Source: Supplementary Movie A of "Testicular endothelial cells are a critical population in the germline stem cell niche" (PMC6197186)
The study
The authors ask whether testicular endothelial cells support spermatogonial stem cells, and which signals control their output of the growth factor GDNF. One part concerns Down syndrome (trisomy 21): human induced pluripotent stem (iPS) cells from trisomy 21 and control subjects were differentiated into endothelial cells, and the two were compared in culture.

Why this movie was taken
It is one of a pair (A and B) cited for the comparison of control and Down syndrome iPS-derived endothelial cells, which covers tube formation on Matrigel and proliferation and migration in response to VEGF. The film is most likely the Matrigel assay. The caption gives no details, so whether this file shows control or Down syndrome cells is unsure. Single panel, transmitted-light greyscale, no fluorescent marker. The printed clock runs from 0 to 15 h; many frames are repeats (about 63 distinct, so roughly 15 min apart, estimated). Stage height (z) is printed at lower left. Scale bar 100 µm.

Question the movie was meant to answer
How do these endothelial cells move and arrange themselves over the hours of filming?

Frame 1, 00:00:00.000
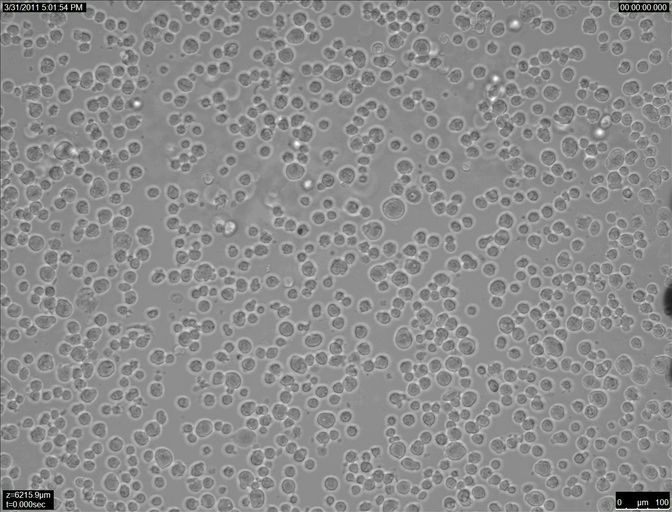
These are endothelial cells derived from human iPS cells, most likely plated on Matrigel, a basement-membrane gel rich in laminin and collagen IV. Endothelial cells normally grip such a matrix through integrins, push out actin-driven protrusions and pull with actomyosin. On soft gels in other work, that traction deforms the matrix, draws neighbours together and aligns them into cords, which cadherin junctions such as VE-cadherin stabilise, while VEGF promotes motility and survival. The film asks how well these cells carry out that programme. Whether they are control or trisomy 21 is not known, and one movie cannot show a difference.

At this point the cells look freshly seeded and have not yet organised. Nearly all are round, with the bright phase-like rim of cells whose cortical tension still outweighs adhesion, and almost none are elongated. They lie scattered singly or in pairs and short chains, contacts that probably reflect dense plating and settling rather than migration. Some have bumpy outlines, which could be early protrusions or blebs from dissociation. Diameters vary widely, perhaps reflecting a mixed differentiated population, cell-cycle stage or unseparated doublets. A few pale, grainy cells may be damaged. The cell-free gaps are small and irregular, with no cords or meshes yet.

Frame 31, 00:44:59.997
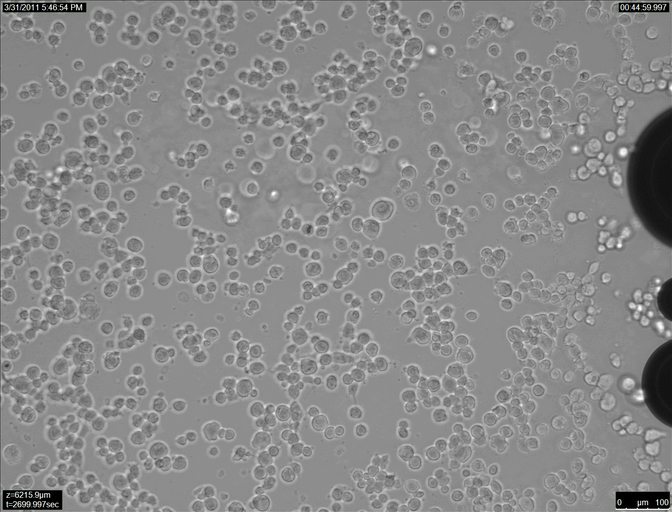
The cells have begun to aggregate while most are still round. Evenly scattered singles and pairs have gathered into clusters of a few to perhaps twenty cells, and the cell-free gaps between them have widened. The gathering was already under way in the first 15 minutes and quickened over the next 30. Neighbours converge on many local centres, and beneath this runs a broader inward movement: cells at the left travel toward the middle of the field at up to roughly 30 µm/h, those near the middle move less, and those at the right edge move the other way. Opposite directions argue against stage drift or simple flow. Probably, short protrusions grip the gel and actomyosin pulls, dragging both matrix and neighbours inward, while cadherins hold cells that touch; in other Matrigel cultures, cells and gel move together (PMC6834294). A few cells now extend thin processes or have become spindle-shaped, so spreading is starting, but no continuous cords exist yet.

Smooth dark bodies, most likely gas bubbles in or under the gel, have enlarged at the right edge. They may push or tilt the matrix there, and the bright cells beside them are probably out of focus, so movement on that side is weak evidence for cell traction.

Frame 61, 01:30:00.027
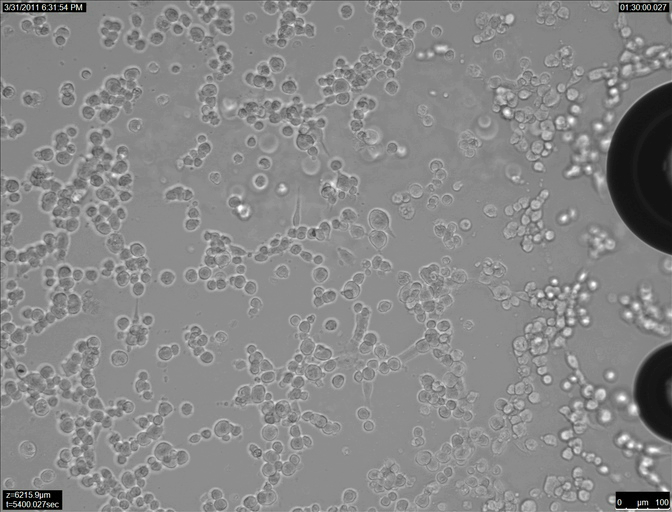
The endothelial cells are moving from clumping to linking: neighbouring clusters now join into short chains and branched strands, and the cell-free spaces between them have merged into larger gaps. A minority of cells do the bridging. Between the central aggregates, one cell had only a short, broad protrusion at 1 h, and by 1 h 15 min its process reached the neighbouring group. A nearby chain lengthened over the same period as a cell beside it sent out a long, thin process into open space. The last 15 minutes added little.

Such processes probably extend by actin polymerisation, anchor through integrins and then carry actomyosin tension between clusters. Matrix strained between two pulling groups could guide them, although no fibres are visible to test this. Most cells are still round, so the strands are largely beaded rows rather than stretched cords, and few close into meshes.

Beside the enlarging bubble, cells have defocused further, so the clustering there may partly reflect gel displacement.

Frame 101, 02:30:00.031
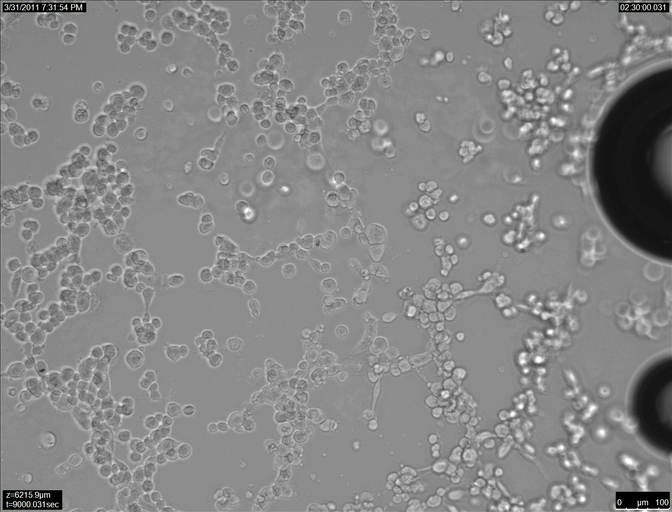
The endothelial cells are now consolidating links rather than making many new clusters. The stretched cells that span gaps are starting to carry the strands. Beside the central aggregates, a process that had been groping into open space reached the small group below by about 1 h 45 min and still spans the gap. A thin link between two groups to its left soon thickened into a tapered neck, and lower down a slender bridge became a short cord of broader cells in a row. Probably cell bodies move into the anchored processes under actomyosin tension while cadherin contacts hold the row together.

Linking remains selective: several small clusters stay isolated, and the long process above the central chain has faded, through retraction or loss of focus. Most cells are still round, so the network is partial, with few closed meshes. The bubble keeps growing and the defocus beside it has spread inward, so apparent compaction there is unreliable, although the stretched bridge at its margin looks like real cell spreading.

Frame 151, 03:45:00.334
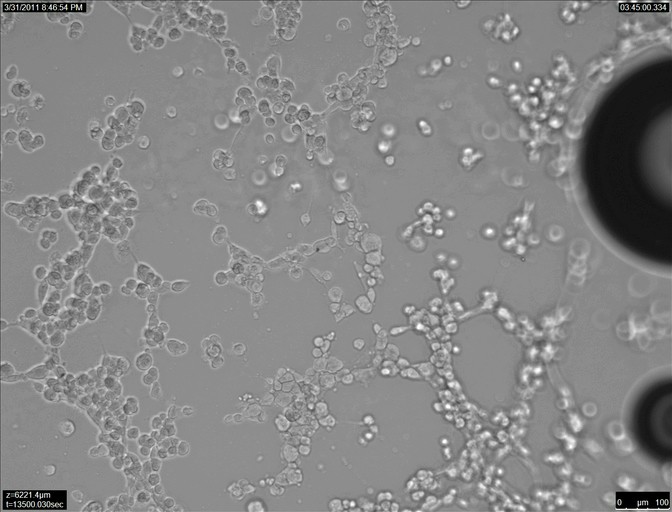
The endothelial cells are now tightening the links they have made, and losing those that do not hold. The beaded central chain has become a smoother cord of stretched cells. The loose cells beside it have drawn into a column, and the lower aggregates have joined into one strand that borders a rounded cell-free mesh. Smooth, taut edges suggest that cells now share tension across their contacts, probably through actomyosin coupled to cadherin junctions.

Linking continues alongside pruning. Above the central chain, a cell pair's process now reaches the group above it. By contrast, the spindle cell hanging below the lower strand shortened and came free by about 3 h, leaving a small bright group with one thin process; perhaps its adhesion lost against the strand's inward pull.

Small clusters near the bubble remain isolated, perhaps too distant to reach neighbours or on disturbed gel. The bubble's growth and a late focus change make the brighter, rounder cells there poor evidence of detachment or death.

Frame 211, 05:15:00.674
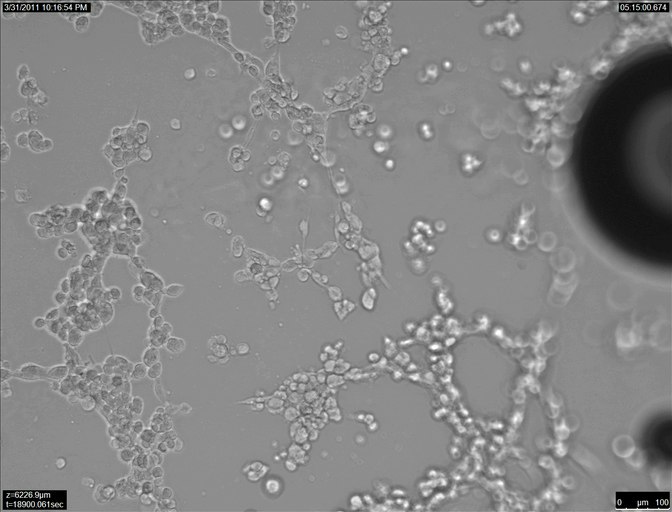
The endothelial cells are now joining separate strands into a branched network while contraction already narrows its openings. Beside the left-hand aggregates, a slender process became a bridge by about 4 h 30 min; with contact below, the column now encloses a cell-free space. The small cluster above has also joined this network. A stretched link ties the upper groups to the central cord, while cells below the central chain have lined up as a new branch.

Compaction continues: the lower aggregate is tighter, with a pointed process still reaching outward, and the mesh wall nearest the bubbles has narrowed into a node. The open mesh beside that wall has lost about a quarter of its area since 3 h 45 min, from roughly 15,000 to 11,500 µm². Actomyosin pull shared across junctions probably does this, drawing opposite walls together even as new links form.

Isolated round cells at the left have also shifted inward, whereas those at the centre barely moved. This uneven drift suggests that the gel itself is deforming, through cell traction or the bubbles, so not all convergence is crawling. The cluster against the large bubble continues into a row of cells along its margin, but the small groups between the bubble and the central cord remain unlinked.

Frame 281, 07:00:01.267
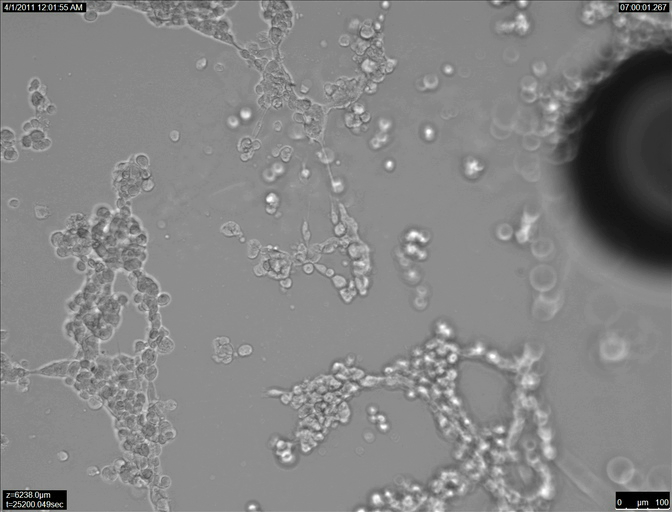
The endothelial cells are now mostly contracting the network they have built rather than extending it. The small cluster above the left-hand aggregates has lost its outward process and been drawn down a shortening neck, while the column below tightens and its enclosed mesh narrows to well under half its area at 5 h 15 min. The right-hand mesh also keeps shrinking, losing about a third of its area (to roughly 8,000 µm²). Gradual shortening with cells still attached fits shared actomyosin tension outpacing protrusion.

The lower aggregate has shortened its pointed process and brought a nearby cell group to its lower tip. The central chain's free end has pulled back, and the cluster beside it has rounded up, yet thin links upward persist, apparently under tension. Tension also divides cells: a group above the right-hand node moves into it while paler neighbours are left behind.

A lone grainy cell at the left has again moved inward, by about 40 µm without a visible protrusion, consistent with gel deformation. The smaller bubble has left view and focus has changed, so apparent movements nearby remain uncertain.

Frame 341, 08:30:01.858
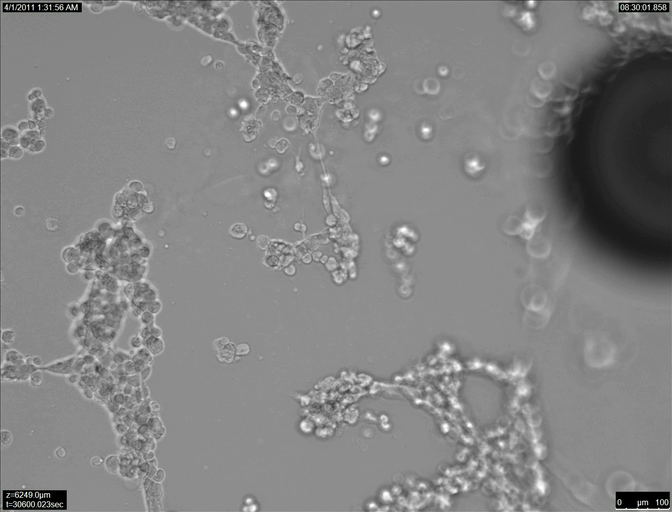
The endothelial cells are still contracting, now concentrating into fewer, denser nodes joined by thinner links. The lower aggregate has rounded up, drawing in its tip and absorbing the bright group beside it, which was in contact by about 7 h 45 min. Meanwhile its neck to the right-hand node has thinned from a row of cells to a taut bridge. Cells probably leave the neck for the aggregates at its ends, as cohesion and shared actomyosin tension favour compact masses over cords.

The left-hand network shortens steadily: its upper cluster descends with the aggregate beneath, and cell outlines blur into a smoother mass, suggesting closer packing. Its mesh narrows but stays open, and the strand below looks smoother and stretched. The central chain shortens too, and a spindle cell on one of its upward threads has rounded, though the thread persists.

Lone cells at the left again shift toward the aggregates without visible protrusions, consistent with traction-strained gel. The smaller mesh near the bubble seems filled, but defocus makes this uncertain.

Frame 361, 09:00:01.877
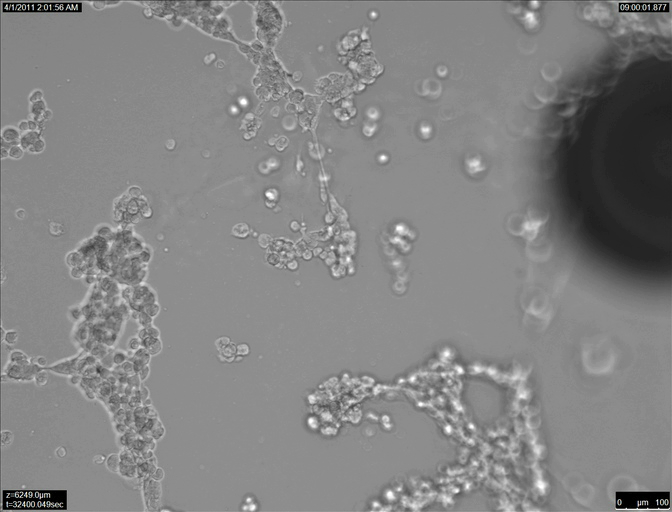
The endothelial cells continue to contract slowly, with no new bridge between groups visible. The lower aggregate draws its ragged outer edge inward and becomes more compact, while its attachment to the taut neck stays almost in place. That fits rounding under cohesion and cortical tension better than the neck reeling the aggregate in. The small bright group beneath stays separate and nearly still.

The left-hand network again pulls its upper cluster downward, and its mesh, now a narrow slit, closes a little further; the right-hand mesh shrinks too, by roughly a tenth. Their walls therefore still yield to the inward pull. The cluster at the far end of the left-hand side bridge looks more compact and tapers into the bridge, probably because the bridge is under load. The central chain's free end creeps upward while its main thread holds.

Lone cells at the left move slightly toward the aggregates, whereas cells beside the bubble barely move although the bubble itself shifts. This modestly favours cell traction over bubble displacement as the cause of the left-hand drift.

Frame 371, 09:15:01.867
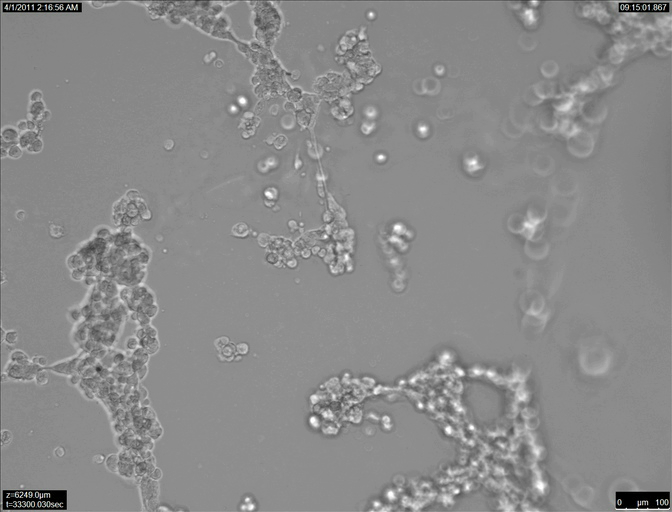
The endothelial cells keep contracting slowly. The large bubble has left view, showing that part of the network was hidden rather than absent. A strand of clustered cells runs from the upper right aggregate toward the middle of the field. Its outer cells were already visible along the bubble's margin, so it was uncovered, not built, in these 15 minutes. The group below this strand still looks separate. The rest of the uncovered area is almost cell-free; either cells were pulled out of it or the bubble displaced them.

Neighbouring cells move only a few micrometres and the network does not visibly recoil, so the bubble was probably not holding these clusters in place. The cells there remain out of focus, suggesting that the gel itself is uneven. Elsewhere, the lower aggregate again draws in its outer edge and the central chain's free end rises at the same slow pace as before, consistent with continued actomyosin tension; the thin links hold.

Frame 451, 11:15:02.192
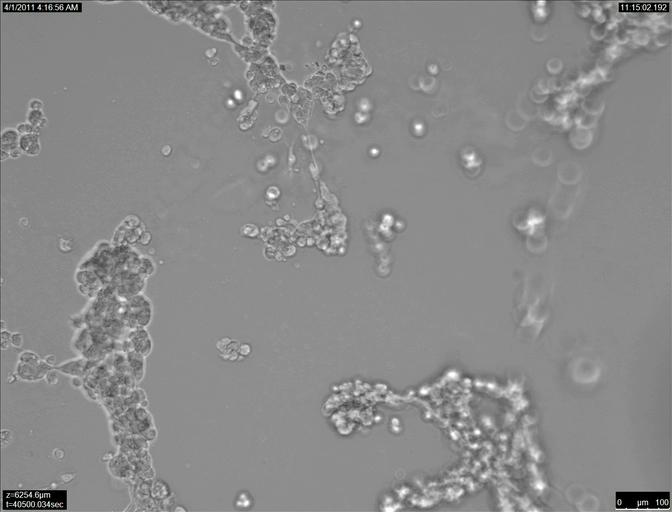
The endothelial cells are now contracting to the point of closing their meshes. The slit in the left-hand network narrows step by step and is sealed by the end. The right-hand mesh also shrinks steadily, from roughly 3,500 µm² to a remnant of about 700 µm² that is still partly open, with blurred cells at its edge. Actomyosin tension shared across cadherin junctions probably draws the walls together until their cells adhere.

Each network pulls toward its own centre: over these two hours the left-hand top cluster descends by about 40 µm, a cell group is drawn into view at the foot of its strand, and the central chain's free end rises by nearly as much. The isolated group between them moves only a few micrometres, arguing against stage drift.

The lower aggregate now moves inward with its neck, and the separate bright pair beneath follows over a shorter distance. Whole-network traction, perhaps partly through the gel, now adds to the rounding noted earlier. The thin links still hold, carrying stretched, beaded cells.

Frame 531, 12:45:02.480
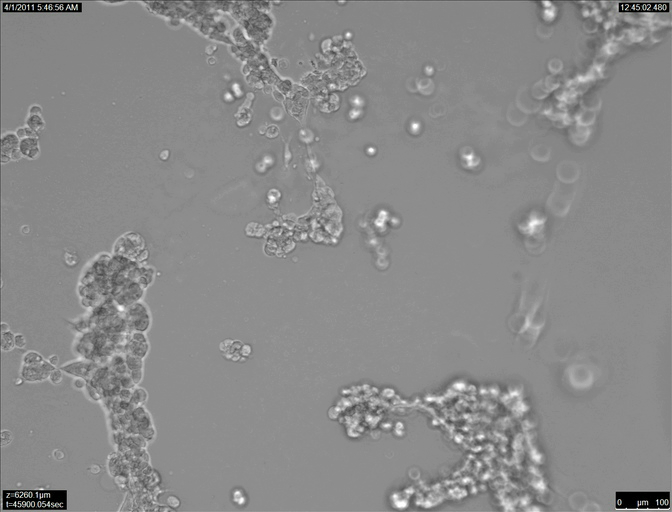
The endothelial cells are still contracting, and the network is losing its last openings. In the right-hand node, the small space that was still partly open at 11 h 15 min fills with cells by about 12 h 15 min. The filling came before the later focus shift, so refocusing alone cannot explain it. The slit between the two upper cords also narrows. Shared actomyosin tension probably pulls the walls together until cadherin contacts can form across the gap.

The same pull shortens the free ends. The left-hand top cluster settles further into its column, its side cluster is drawn closer along the bridge, and the central chain rises and thickens into a more compact mass. The lower aggregate moves toward its node while the thin neck holds, and the separate pair beneath again follows by a similar distance, consistent with gel-borne traction. The isolated group between the networks barely moves. No new bridge between groups is visible, so remodelling now favours dense masses over a tube-like mesh.

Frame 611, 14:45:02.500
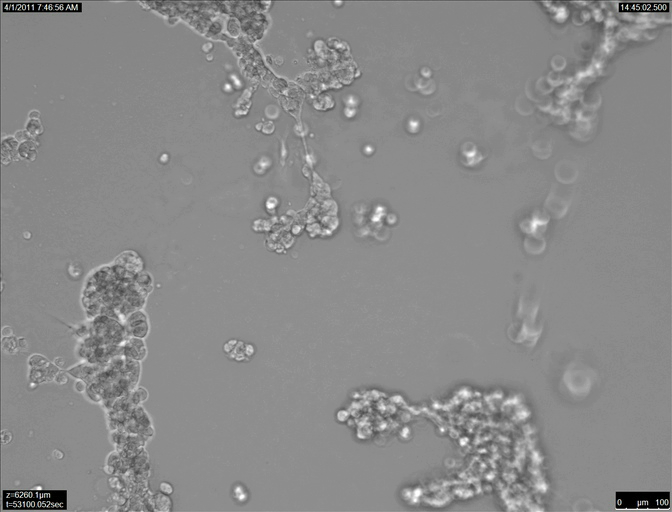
The endothelial cells are still gathering into dense masses, slowly, with no new bridge between groups. The left-hand column keeps shortening as its top cluster settles downward, and a pale lone cell beside it moves down too, although no link between them is visible; this again fits traction carried through the gel. Contraction has not stopped protrusion, however. A fine process on the column's side lengthens from about 20 to 50 µm as its tip advances outward while the cell at its base hardly moves, so it is more likely an actin-driven protrusion probing the gel than a retraction fibre left behind.

The lower aggregate and its separate bright pair shift further toward the right-hand node. The neck shortens without breaking, while the node's lower arm draws in as well. The central chain rises, and its beaded thread to the upper cord looks straighter, as expected of a link under tension.

Compaction also works without the network: beside the central chain, a small group's row of trailing cells starts to swing inward by 13 h and is tucked under the group by about 14 h. Cadherin-based cohesion could do this locally, although defocus limits the detail.

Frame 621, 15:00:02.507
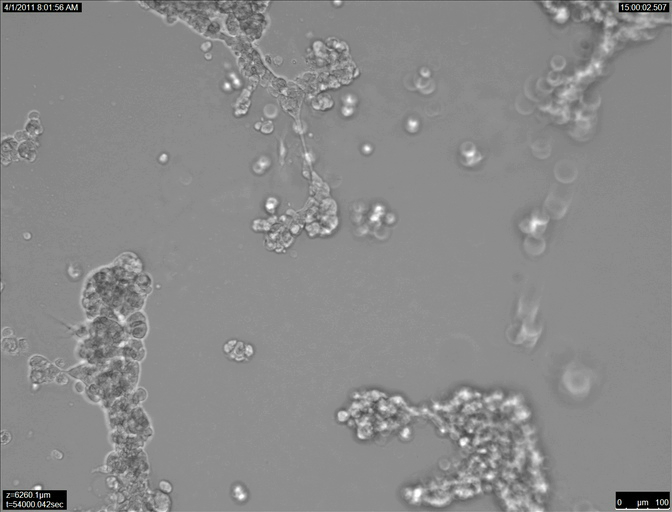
The endothelial cells barely changed in these last 15 minutes, so the network ends the film under tension, contracting too slowly to follow reliably over one interval. The top of the left-hand column settles very slightly again, while the lower aggregate, its neck and the separate bright pair stay almost in place. The beaded thread from the central chain to the upper cord neither breaks nor visibly shortens, so its junctions and anchorage probably still balance the pull. The fine process on the column's side also persists at about its full length, so at least one cell at the edge of the mass keeps its protrusion.

Over 15 h, these cells first aggregated and bridged gaps, then pulled most links into dense masses, leaving small groups stranded. Contractile pull and cohesion probably outweighed spreading and matrix anchorage. Whether that reflects trisomy 21, plating density or an uneven gel cannot be judged from one film.

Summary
Endothelial cells build networks by gripping matrix, extending protrusions and pulling on matrix and neighbours, while cadherin junctions hold touching cells together. This is known from other work, in which myosin II inhibitors slow Matrigel patterning in carcinoma cells (PMC6834294); no molecule or force was measured here. At 0 h the cells were round and scattered. By 45 min they had gathered on many local centres, while left-side cells also moved inward together. By 1 h 30 min a minority of elongated cells had begun bridging clusters. Between 2 h 30 min and 5 h 15 min, bridges thickened into cords, strands joined and a few meshes formed, although some links failed. Contraction overlapped with this: the right-hand mesh was shrinking from 2 h 30 min, and from about 5 h 15 min contraction dominated as free ends withdrew, nodes grew denser and necks thinned. The left-hand mesh sealed by 11 h 15 min and the right-hand one filled by about 12 h 15 min. Compaction then slowed, leaving dense masses, a few taut threads and stranded groups at 15 h. Probably, contractility and cohesion outweighed spreading and anchorage.

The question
The movie partly answers it. The cells arrange themselves in two overlapping phases: aggregation with selective bridging (0 h against 2 h 30 min), then collective contraction (8 h 30 min, 11 h 15 min and 15 h). Small meshes close while the large cell-free areas between networks keep widening. The cells mostly move as connected groups, with little sustained crawling by single cells. The result is a partial, temporary network that collapses into dense masses, not a stable tube-like mesh; no lumen can be identified. In the paired film (Movie B), more cells are elongated by 2 h 30 min and long thin cords form, yet dense masses also result by about 11 h, so collapse is not peculiar to this film. Neither film is labelled by genotype and their magnifications differ, so they cannot show which is trisomy 21 or how VEGF acts. In other work, trisomic endothelial cells were slower to form tubes at 1 h but similar by 12 h (PMC9505374). Bubbles, defocus and uneven gel make the right side less reliable, and cells leave the field.

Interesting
1. Separate cells follow contracting networks. Between 9 h 15 min and 15 h a lone cell beside the left-hand column moved about 80 µm and the bright pair beneath the lower aggregate about 45 µm, while the central isolated group moved about 15 µm. Traction may travel through the gel. Moderately sure; unseen processes are possible. Embed beads for traction microscopy, and inhibit myosin II with blebbistatin.

2. Only a minority of cells elongated and bridged clusters (1 h 30 min to 3 h 45 min). The differentiated population may be mixed, or position may decide. Sure of the pattern, unsure of the cause. Track cells live, then stain for VE-cadherin and CD31, or replate sorted cells.

3. Meshes closed while the beaded thread above the central chain lasted from about 8 h 30 min to 15 h. Two-ended anchorage may stabilise links, whereas walls close enough to touch may adhere and zip shut. Low to moderate confidence, from few examples. Cut threads by laser and measure recoil, or block VE-cadherin and watch closure.

